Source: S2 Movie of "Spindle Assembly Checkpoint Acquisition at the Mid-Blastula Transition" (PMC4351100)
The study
The authors use early zebrafish embryos to ask when the spindle assembly checkpoint works and what controls it, timing mitosis in live embryos with or without the microtubule-depolymerizing drug nocodazole.

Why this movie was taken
It is listed as the untreated control, to follow cleavage cycles before the mid-blastula transition. The embryo was injected at the 1-cell stage with PCNA-GFP protein and Alexa 647-Histone H1 (chromatin). This single grayscale panel is listed as the PCNA-GFP channel; PCNA is a replication factor whose distribution between nucleus and cytoplasm is used to judge nuclear envelope state and cell cycle stage. Channel and treatment are not labelled in the frames, so they rest on the caption and file number. Imaged at about 2.5-3 h post fertilization, 20x objective, one z-series per minute (10 planes, 10 µm apart), shown in the paper as maximum projections. The printed clock runs from -00:08 to 00:30 over 39 frames, read as hours:minutes; what time zero marks is not stated. No scale bar.

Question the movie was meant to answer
How does the PCNA-GFP signal in and around the nuclei change over time in an untreated embryo, and with what timing?

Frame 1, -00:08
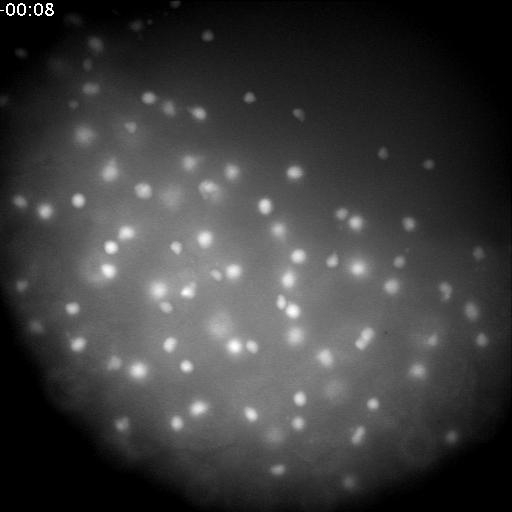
This is the blastoderm of an early zebrafish embryo, a mound of blastomeres on top of the yolk, dividing rapidly on maternally supplied proteins. In work on these cleavage stages, cells alternate between DNA replication and mitosis with almost no gap phases, roughly every 15 minutes and nearly in step. PCNA, the sliding clamp that holds polymerases on DNA, is imported into interphase nuclei. When the envelope breaks down at mitotic entry it disperses into the cytoplasm, and it is imported again once daughter envelopes form. Nuclear PCNA-GFP therefore reports a closed envelope, and the time without it approximates mitosis. Here, without nocodazole, the movie should provide the normal length of mitosis, the baseline for asking whether a spindle checkpoint can delay exit.

Nearly all visible blastomeres are now in interphase: dozens of compact nuclei hold PCNA well above a dimmer cytoplasmic pool. Several nuclei are lobed or notched, which probably means they re-formed recently, since zebrafish cleavage nuclei are built by fusion of karyomeres, envelopes around individual chromosomes. Nuclei overlapping in the projection could look similar. Most of the cells are probably in early S phase, but one frame cannot settle that. The few diffuse, faint patches may be deeper nuclei out of focus or cells out of step.

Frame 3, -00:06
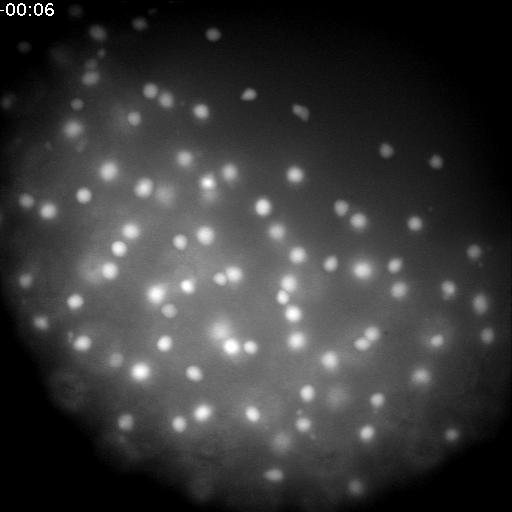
The blastomeres are moving from nuclear rebuilding into full interphase, importing PCNA into enlarging nuclei. Over two minutes nearly every nucleus swells and rounds up, gaining about a tenth in radius at the median, and many of those notched or angular at the start become smooth discs. That fits recently re-formed envelopes sealing, fusing and expanding as proteins pour in, and it strengthens the earlier reading of mitotic exit just before the movie began. The cytoplasm between nuclei darkens a little while the nuclei stay bright, as expected if import draws PCNA from the maternal pool. Replication is probably under way, but import alone could produce this signal.

One apparently lobed nucleus now resolves as two touching discs, so it was probably two nuclei overlapping in projection. A few nuclei near the blastoderm edge remain elongated or bilobed, perhaps lagging slightly. Most of the diffuse patches brighten against their surroundings, as the sharp nuclei do, so they are probably closed nuclei too, lying deeper and still filling, or late re-forming ones, not cells in mitosis. No nucleus clearly loses its PCNA, so envelope breakdown has not begun.

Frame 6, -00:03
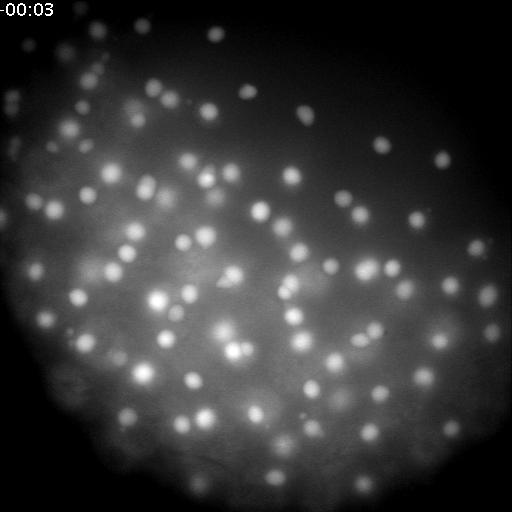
The blastomeres stay in interphase, and their nuclei keep expanding behind closed envelopes. The typical nucleus is about 15% wider than three minutes ago and still holds PCNA well above the cytoplasm. Several, though, look wider without being brighter, and a few are slightly dimmer at their centres. Water and protein entry may now be enlarging the nuclei about as fast as import fills them, diluting PCNA without loss. A shift in focus could contribute.

The laggards near the blastoderm edge are catching up: a bilobed nucleus has become a smooth oval and a notched neighbour has rounded, consistent with karyomere fusion finishing slightly late there. Neighbouring nuclei that now touch are probably crossing in projection as they move, not fusing. Some formerly diffuse patches keep brightening and have become more disc-like, as expected of deep nuclei growing or moving into focus, or of late re-forming ones.

DNA synthesis is probably under way, but the smooth signal shows no replication foci. No nucleus has clearly released its PCNA, so mitotic entry has not begun.

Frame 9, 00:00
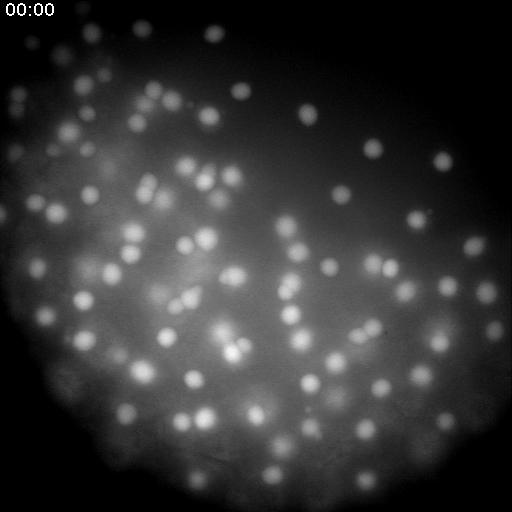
The first blastomeres are entering mitosis: their nuclear envelopes are opening and PCNA is escaping into the cytoplasm. In the middle of the blastoderm, one bright nucleus is gone by -00:01, while a neighbour dims at that point and vanishes by 00:00. Others, still bright at -00:01, are now absent or only hazy patches. Neighbouring nuclei stay sharp, so focus drift is unlikely. Each loss takes about one or two minutes, far faster than the preceding growth, as expected when Cdk1 activity dismantles pores and lamina in a switch-like way.

Most nuclei remain closed, rounded and somewhat larger, so the cells are only loosely in step. Several of the first to open had been among the brightest, perhaps because they began importing PCNA earlier. Their interphase lasted at least seven minutes in view, and they have probably completed S phase. Time zero falls close to these first breakdowns, and may have been set by them. The hazy remnants probably hold dispersing PCNA; chromosomes and spindles are not visible in this channel.

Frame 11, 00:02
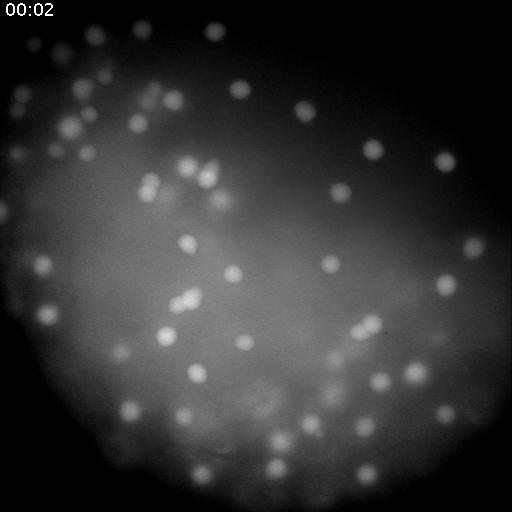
Mitotic entry is now sweeping through the central blastoderm. Roughly a third or more of the nuclei closed at 00:00 have lost their PCNA by 00:02, mostly in the middle of the mound, while most nuclei toward the edge stay closed. As nuclei dim and vanish, the central cytoplasm brightens into an even haze, which supports release through opened envelopes rather than PCNA destruction or focus drift. Individual losses still take one to two minutes: some nuclei are half-faded at 00:01, others disappear within one frame.

In other work on zebrafish, cleavage divisions spread from the animal pole toward the margin, so this may be such a wave, with Cdk1 crossing its threshold at slightly different times. It is patchy, though: small, crisp nuclei persist beside cells that have opened, and some nuclei near the edge open early. The persisting ones may lie in a different layer. My link between brightness and early entry is therefore confounded by position and depth. No opened nucleus has clearly re-formed.

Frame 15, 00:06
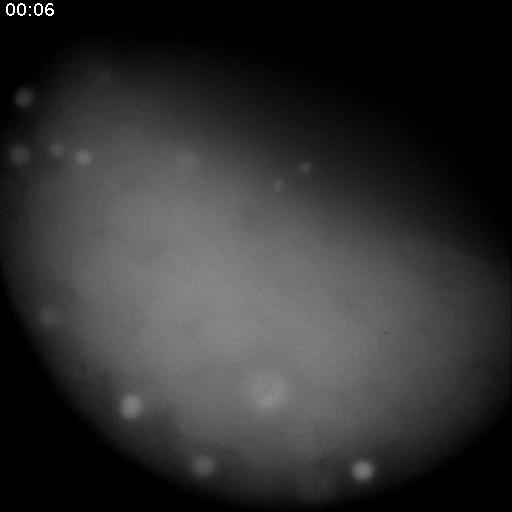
The blastoderm is now almost entirely in mitosis, and one cell is probably already leaving it. Of roughly sixty nuclei closed at 00:02, nearly half have opened by 00:03 and fewer than ten clearly hold PCNA by 00:06, while the released protein fills the cytoplasm as an even haze. Entry is steep, then tails off among stragglers, mostly along two stretches of the edge.

One whole side of the edge opened within a minute of 00:02, before several central nuclei that lasted to 00:04 or 00:05, so a simple centre-to-margin wave does not describe this entry; it is regional and patchy, probably reflecting local differences in Cdk1 timing.

At 00:06 two small, crescent-shaped PCNA spots appear on either side of the place where the very first nucleus opened at -00:01. They are probably its two daughters beginning import after anaphase, which makes this cell's mitosis, measured as time without nuclear PCNA, about seven minutes. The companion histone movie of the same embryo agrees: condensed chromatin stands there at -00:01 and has split into two masses by 00:04. One large diffuse patch toward the lower part of the blastoderm persists through all this, perhaps a deep, out-of-focus nucleus that is still closed.

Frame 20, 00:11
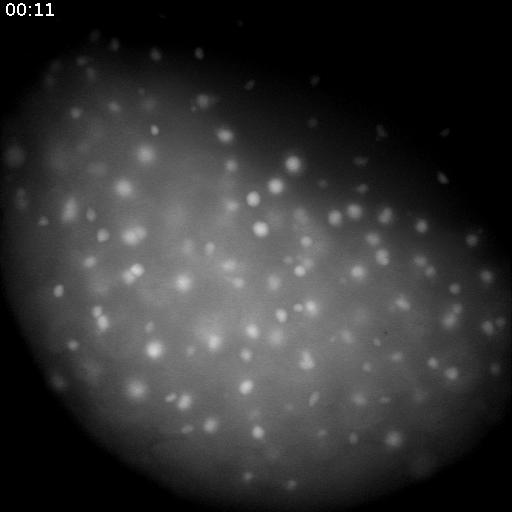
The blastoderm is now leaving mitosis: daughter nuclei are closing their envelopes and pulling PCNA back out of the cytoplasm. The two crescents brighten and round up by 00:07, joined by a second pair flanking the site of the second cell to open, which had lost its PCNA at 00:00. Both leading cells thus spent about seven minutes in mitosis, and my reading of the crescents as re-forming sisters is supported. Re-formation stays limited to a few cells at 00:08, then accelerates, and by 00:11 around 120 nuclei hold PCNA. That already exceeds the roughly 95 to 100 closed before entry, as expected if each parent has given two daughters, though more are still arriving. The cytoplasmic haze thins as they fill. Later arrivals are small and often notched or paired, probably still fusing karyomeres, while the earliest are already large, bright discs.

Entry and exit are both staggered. Half the parents had opened by about 00:02 to 00:03 and exit is now at full pace around 00:10 to 00:11, so exit trails entry by roughly seven to eight minutes, a provisional normal length of mitosis. Lower-edge stragglers opened by 00:07, while some at the opposite edge persisted longer. The large diffuse patch vanished within a minute at 00:08, so it was probably a late-entering nucleus, perhaps deep and out of focus.

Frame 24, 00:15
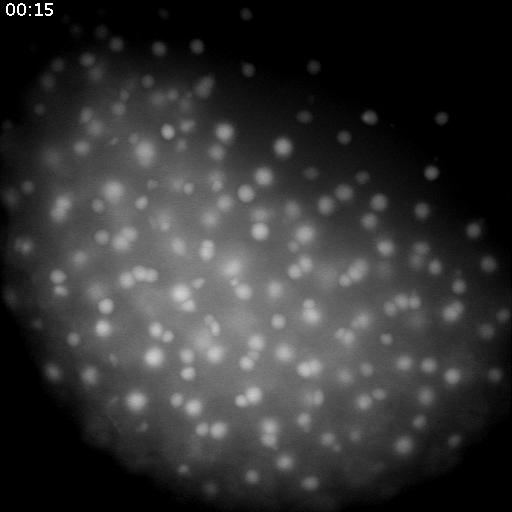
The blastoderm is completing mitotic exit and most cells have entered the next interphase. Late daughters keep closing envelopes and importing PCNA, raising the count from around 120 nuclei to roughly 170 to 175, close to twice the 95 to 100 parents closed at 00:00, as one division should give. The cytoplasmic haze thins, most obviously toward the lower edge. Along the far edge, nuclei notched or angular at 00:11 are smooth discs by 00:13 to 00:15, repeating the rounding seen at the start, probably as karyomeres finish fusing.

The earliest daughters, closed since about 00:06 to 00:07, reached their peak brightness near 00:10 and now widen while dimming slightly, so growth again appears to offset import. The last small, irregular nuclei appear around 00:12 to 00:15, mostly in the upper-left and central blastoderm. Exit thus spans about eight or nine minutes, similar to entry, and in both the middle half of the cells pass within about two minutes, so early and late cells probably spend similar times in mitosis.

No re-formed nucleus clearly loses PCNA yet.

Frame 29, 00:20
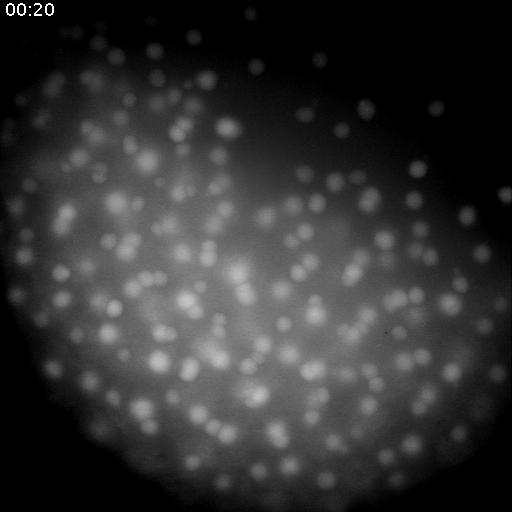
Most blastomeres remain in interphase, but a small cluster of cells in the upper central blastoderm is starting the next mitosis. Three large, bright nuclei there, still closed at 00:17, have lost their PCNA by 00:18, and a neighbour present at 00:19 has gone by 00:20. Nearby nuclei persist, so envelope breakdown is likelier than focus drift. Followed frame by frame, these four are the two sister pairs that re-formed first: one pair, closed since 00:06, opens together at 00:18, while the other, closed since 00:07, splits, one sister opening at 00:18 and the other at 00:20. Their interphase lasted 11 to 13 minutes, and the cycle from breakdown to breakdown about 18 to 20, so in this lineage the lead passes from one division to the next, while even sisters can differ by two minutes.

Elsewhere, nuclei widen and often dim slightly, consistent with expansion diluting imported PCNA, though imaging loss could contribute. Several small, angular latecomers have become rounded, probably completing karyomere fusion. One faint, notched nucleus emerges in the left blastoderm around 00:20, perhaps a very late daughter or one moving into focus. Replication is probably under way in most cells, but the smooth nuclear signal cannot show it.

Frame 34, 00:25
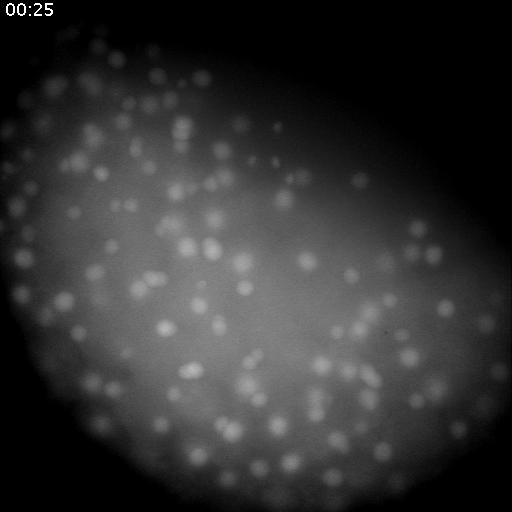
The blastoderm's second mitotic wave is gathering pace, and its first cells are probably already leaving division. About a third of the nuclei closed at 00:20 have released their PCNA by 00:25, evening out the cytoplasmic haze. Losses are scattered through the centre until about 00:22, then clear most of the upper-right edge by 00:25. Left and lower nuclei mostly stay closed, so entry is again regional.

At 00:25 about four small, crisp PCNA spots appear in two pairs, each flanking the place where one of the two sisters that opened together at 00:18 had been. They are probably their daughters starting import, and the companion histone movie shows chromatin separating there by 00:23 to 00:24. Mitosis in this lineage again takes about seven minutes, matching the first round, and first re-formation trails its predecessor by 19 minutes, in line with the leaders' cycle.

This entry is less synchronous: seven minutes after first breakdown, most nuclei remain closed, whereas few did last time. Exit from the previous mitosis was tight, so the extra spread has probably arisen during this interphase, perhaps because it is lengthening in many cells, as known near the mid-blastula transition.

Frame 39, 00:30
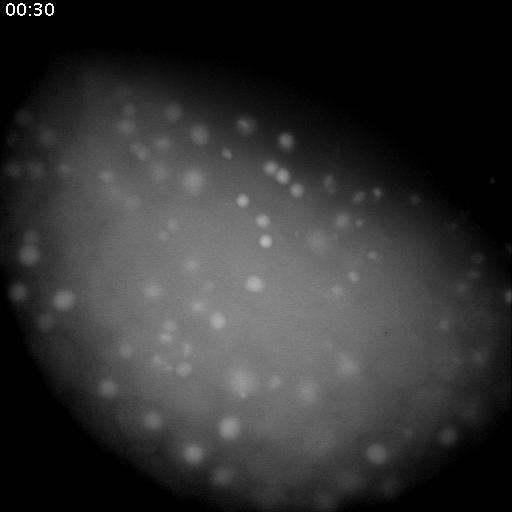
The blastoderm is now mostly in its second mitosis, while its leading cells already rebuild nuclei for another interphase. Most nuclei closed at 00:25 release PCNA by 00:29, across the centre and then much of the upper-left edge. Some bright central nuclei vanish within a minute, and the cytoplasm becomes a more even haze.

The four early spots brighten and round up, confirming them as re-forming daughters. A central pair joins them at 00:26, about eight minutes after their likely parent opened, followed by a third neighbour. By 00:29 to 00:30 small nuclei appear along the upper-right edge, which emptied by 00:25, so mitosis there again probably takes around five to seven minutes. At 00:30 another cluster of small, irregular nuclei appears in the left-central blastoderm, so exit is starting in a second region.

About twenty to thirty large parental nuclei, mainly along the left and lower edges, remain closed twelve minutes after first breakdown, supporting reduced synchrony. Half the cells had entered by about 00:26 to 00:27, some 24 minutes after the same point in the first round, against 19 for the leaders. Nuclei that could be followed from re-formation to breakdown mostly spent 14 to 16 minutes in interphase, and many of the holdouts have exceeded that, so the leaders' 11 to 13 minutes is the short extreme. Interphase therefore varies widely from cell to cell while mitosis stays short.

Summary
The blastomeres of this early embryo alternate between interphase and mitosis, using stored maternal proteins. Closed nuclei import PCNA; envelope breakdown releases it into each cell's cytoplasm, and new daughter nuclei take it up again. From -00:08 nuclei round up and widen by about a third, probably while replicating. The first open around -00:01 to 00:00, and by 00:06 nearly all PCNA is a cytoplasmic haze. Breakdown takes one or two minutes per nucleus, whereas refilling and growth take many, as expected of switch-like Cdk1 activation followed by steady import.

The first daughters appear at 00:06, and most cells are back in interphase by 00:15. About 95 to 100 closed nuclei at 00:00 become roughly 170 to 180 by 00:15 to 00:20, consistent with one division. The four daughters of the first two cells to divide are also the first to open again, at 00:18 to 00:20, and their own daughters re-form from 00:25. At 00:30 the second round is unfinished: small new nuclei, mitotic cells and large closed parents coexist. This channel shows no replication foci, chromosomes or spindles, so S phase is inferred; the companion histone movie of the same embryo shows chromatin separating in the leading cells at about 00:04, between loss and return of PCNA.

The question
PCNA-GFP cycles from nuclear (-00:08 to 00:00) to cytoplasmic (00:06), back to nuclear (00:11 to 00:20), then mostly cytoplasmic again (00:30). Mitosis without nuclear PCNA lasts about seven minutes in the leading cells in both rounds, and seven to eight for the population in the first. Interphase is 11 to 13 minutes in the leaders, typically 14 to 16 in other tracked nuclei, and longer in those still closed at 00:30. The breakdown-to-breakdown cycle is about 18 to 20 minutes in the leaders, but about 24 between the points when half the cells had entered. The movie answers clearly how the signal changes and largely with what timing. The limits are one-minute resolution, crowding in projection, which breaks some tracks, and a second round that is cut off. It gives a control mitosis length but cannot by itself test the checkpoint.

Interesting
1. Timing is partly inherited. The first two cells to divide produced the first four nuclei to divide again, and across the field regions that entered early in the first round tended to enter early in the second (rank correlation about 0.36). Yet sisters could differ by two minutes. Cells may pass on their phase, or local cytoplasm may set it. Sure of the leading lineage, moderately of the regional trend; full lineage tracking with a Cdk1 sensor would separate these. In fixed zebrafish embryos, too, coherent mitotic pseudo-waves in cycles 8 and 9 give way to chaotic local patterns in cycles 10 and 11 (PMC13680386).

2. Nuclei at 00:20 are dimmer and slightly smaller than at 00:00: they stand a little over half as far above the cytoplasm and are about 7% narrower at the median. The mitotic haze is equally bright at 00:06 and 00:30, so bleaching alone is unlikely. More nuclei may be sharing a limited maternal pool of PCNA or import factors. Moderately sure, since depth and differing cell cycle phase interfere. Published work disagrees on size: one study describes nuclear volume falling in early zebrafish development (PMC6283880), another finds it nearly constant over these divisions (PMC13680386). Measure total PCNA per nucleus in 3D, and vary the dose of PCNA or importin.

3. The second round is less synchronous: the middle half of the cells enter over about two minutes in the first and nearly five in the second, although they left the first mitosis within about two. The spread therefore arises during interphase, which may be lengthening unevenly as the mid-blastula transition approaches. Fairly sure of the spread, less of its cause; Chk1 inhibition or altered ploidy could test it.

